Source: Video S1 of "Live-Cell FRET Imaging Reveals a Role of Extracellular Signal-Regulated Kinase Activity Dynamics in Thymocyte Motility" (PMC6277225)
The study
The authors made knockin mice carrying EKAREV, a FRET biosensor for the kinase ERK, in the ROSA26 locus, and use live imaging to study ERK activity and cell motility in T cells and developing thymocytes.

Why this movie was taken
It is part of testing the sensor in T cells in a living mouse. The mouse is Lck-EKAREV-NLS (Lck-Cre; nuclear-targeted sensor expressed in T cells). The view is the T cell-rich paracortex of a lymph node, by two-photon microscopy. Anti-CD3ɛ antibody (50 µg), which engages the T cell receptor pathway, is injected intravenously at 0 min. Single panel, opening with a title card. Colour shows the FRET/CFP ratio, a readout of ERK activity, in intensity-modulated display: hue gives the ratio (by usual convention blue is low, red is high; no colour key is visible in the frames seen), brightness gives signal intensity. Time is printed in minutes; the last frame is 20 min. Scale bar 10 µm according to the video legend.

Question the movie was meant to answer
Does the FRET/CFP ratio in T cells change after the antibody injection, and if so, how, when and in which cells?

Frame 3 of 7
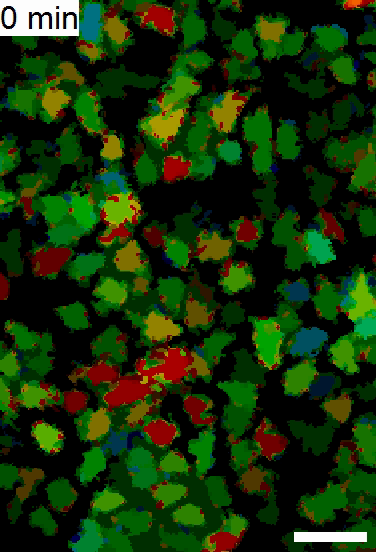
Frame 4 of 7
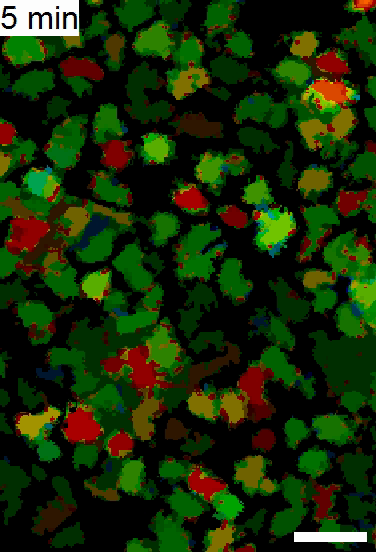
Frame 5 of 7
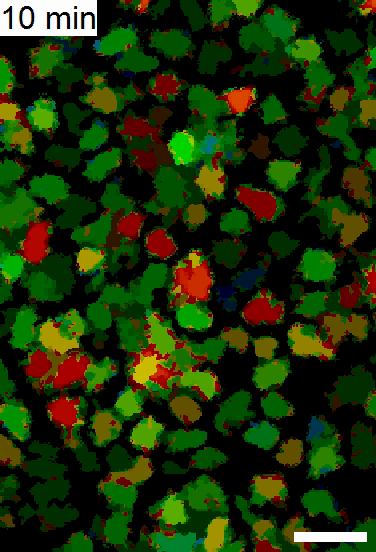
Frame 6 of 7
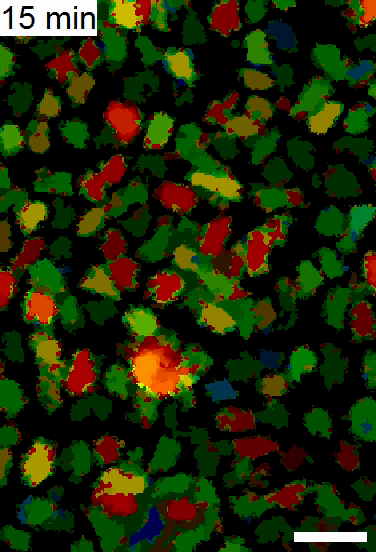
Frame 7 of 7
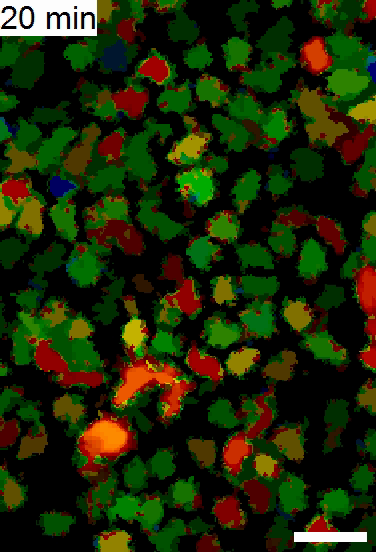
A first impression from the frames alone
ERK activity rises late, in a scattered minority of T cells rather than across the population. Seen: high-ratio nuclei are about 13-15% of those counted in the earlier notes at 0, 5 and 10 min, then about 27% at 15 min and 25% at 20 min, while about half of all nuclei stay low. High nuclei lie beside low ones. Known: CD3 cross-linking can drive ERK within minutes in culture, and Ras-ERK activation in lymphocytes can be switch-like. Inference: a threshold combined with uneven antibody access could give this late, partial, plateauing response. Cells could also pulse asynchronously, keeping the fraction constant. Turnover of cells in the plane and the lack of a control injection limit the claim.

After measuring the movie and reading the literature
More T cells turn red after antibody
After injection of an antibody that triggers the T cell receptor, the share of lymph-node T cells in the highest ERK colour about doubles between 10 and 15 minutes, but five colour-coded frames cannot tell whether a special minority switched on or the whole population drifted upward.

Injected anti-CD3 cross-links the T cell receptor and should raise ERK activity. The first reader saw a late rise in a scattered minority of paracortical T cells and suggested a threshold.

The tests that would settle this cannot be run: the movie has no control injection, no raw ratios and no trackable cells. What can be counted supports the observation. Red (highest-ratio) nuclei number 16/190, 18/177 and 16/178 at 0, 5 and 10 min, then 36/178 and 37/182 at 15 and 20 min. The step survives three segmentation settings and three brightness cut-offs. Nuclear number, size and brightness hold steady, so gross loss of focus is unlikely, and red nuclei are not significantly clustered.

The shape of the response is undecided. Red is only the clipped top colour. Yellow plus red goes from 19.5% to 39%, but its early rise is only suggestive (0 v 5-10 min p=0.06), so I do not dispute 'late'. A linear trend is modestly preferred to a step. Green nuclei are still 107/182 at 20 min. The palette is coarse at low brightness, which hides changes within green, but I cannot say how much of the low group this explains.

I compared 'every cell shifts equally' with 'a fraction jumps to red'. The shift fits all five frames (p=0.46), and the jump fails for 0 v 20 min (p=0.009) and for the brightest nuclei (p=0.011). Yet in the less bright nuclei the shift fails (p=0.005) and the jump fits (p=0.74), and 5-10 v 15-20 min also favours the jump. Red nuclei are brighter than others, so splitting by brightness is biased either way.

The source paper tips the balance a little towards a broad shift. It states that T cells are heterogeneous and that the ratio rises 'rapidly and remarkably'. Fig. 1H shows the whole cloud higher at 60 min, its top more than its bottom. In a second mouse nearly all cells move; in a third the change is small. MEK inhibitor lowers the ratio. But 60 min says little about the first 20, which the paper does not plot.

Drift in depth or scatter is not excluded: in the thymocyte movie the red fraction changes by 12 points without antibody, though downward.

Switch-like or mixed responses are known from culture; I found no paper with this in vivo time course. I judge it the early part of the paper's own result: the rise in high-ratio nuclei is seen in one mouse; minority against population, and threshold, cannot be told apart.

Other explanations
1. Threshold (switch-like) response in a subset, as the first reader proposed: about 20%. For: red steps 16/178 to 36/178 between 10 and 15 min; jump model (about 12% of cells) fits pooled early/late (p=0.36), 5-10 v 15-20 min (p=0.93) and the V 30-100 nuclei (p=0.74), where shift fails. Against: jump fails for 0 v 20 min (p=0.009) and bright nuclei (p=0.011); published 60-min plots are not two separate groups. A subset count is in any case not evidence for a switch in single cells, because no cell is followed.

2. Uneven or slow antibody access from vessels: about 15%. For: delay, and slow entry of i.v. antibody into node tissue (general knowledge; my searches found no direct paper). Against: no clustering of red nuclei, but cells move and no vessel is marked, so weak. Untested.

3. Imaging cause (plane or depth drift, scatter, bleaching of one fluorophore, injection effect): about 15% as the whole cause in this movie. For: single plane, no control injection; the thymocyte movie's red fraction drifts by 12 points without antibody. Against: nuclear counts, area and brightness steady; MEK inhibitor lowers the ratio in three mice at 90 min.

4. Asynchronous pulses: cannot be tested at 5-min spacing; constant-rate pulsing would not raise the fraction. The paper rarely saw pulses in thymocytes.

5. Autofluorescent or overlapping cells: a few large bright orange objects at 15-20 min; too few to make 36-37 red nuclei.

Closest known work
Nearest: PMC6277225 (source, opened): same experiment; single-cell ratios before and 60 min after. Left as new: only the 5-20 min counts of high-ratio cells in one mouse.
PMC3484110 (opened): EGF in HEK293 cells; graded single-cell ERK plus protein noise and a threshold gives bimodal populations; cites bistable Ras in T lymphocytes. Same idea, in culture, another receptor.
PMC1978524 (opened): human memory Th cells; NFATc2 all-or-none, NF-kB graded. Same digital/graded question, not ERK, not in vivo.
PMC5968092 (opened): i.v. anti-CD3 in NOD mice; T cell movement changes soon after injection. Different site, no ERK readout.
PMC4702216 (opened): calcium FRET mice; sporadic short signals in B cells and T cells in vivo. Different signal; the passages I read show no i.v. anti-CD3 time course.
PMC6387119 (opened): review of ERK FRET imaging; my word search found no lymph-node T cell anti-CD3 data.

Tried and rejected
First segmentation run crashed on a print statement and was repeated. Spatial clustering and image thirds: no clear pattern. Shift plus changing spread: no better than shift alone. My own first conclusion, that a common shift is clearly better supported than a jump, did not survive the full set of frame pairs and brightness groups and is withdrawn. So is my claim that the unresponsive half is largely a display effect: the coarse palette is real, but its share is not measured. In V 30-60 nuclei the tests are unstable because counts are tiny (5-10 v 15-20 min rejects both models, 0.005 and 0.003). Power of 0.78 and 0.89 was simulated only for all nuclei, 0-10 v 15-20 min, which accepts both models. Tests that cannot be run here: control injection, raw ratios, tracking, depth control. Literature searches gave no direct match on in vivo anti-CD3 ERK kinetics.

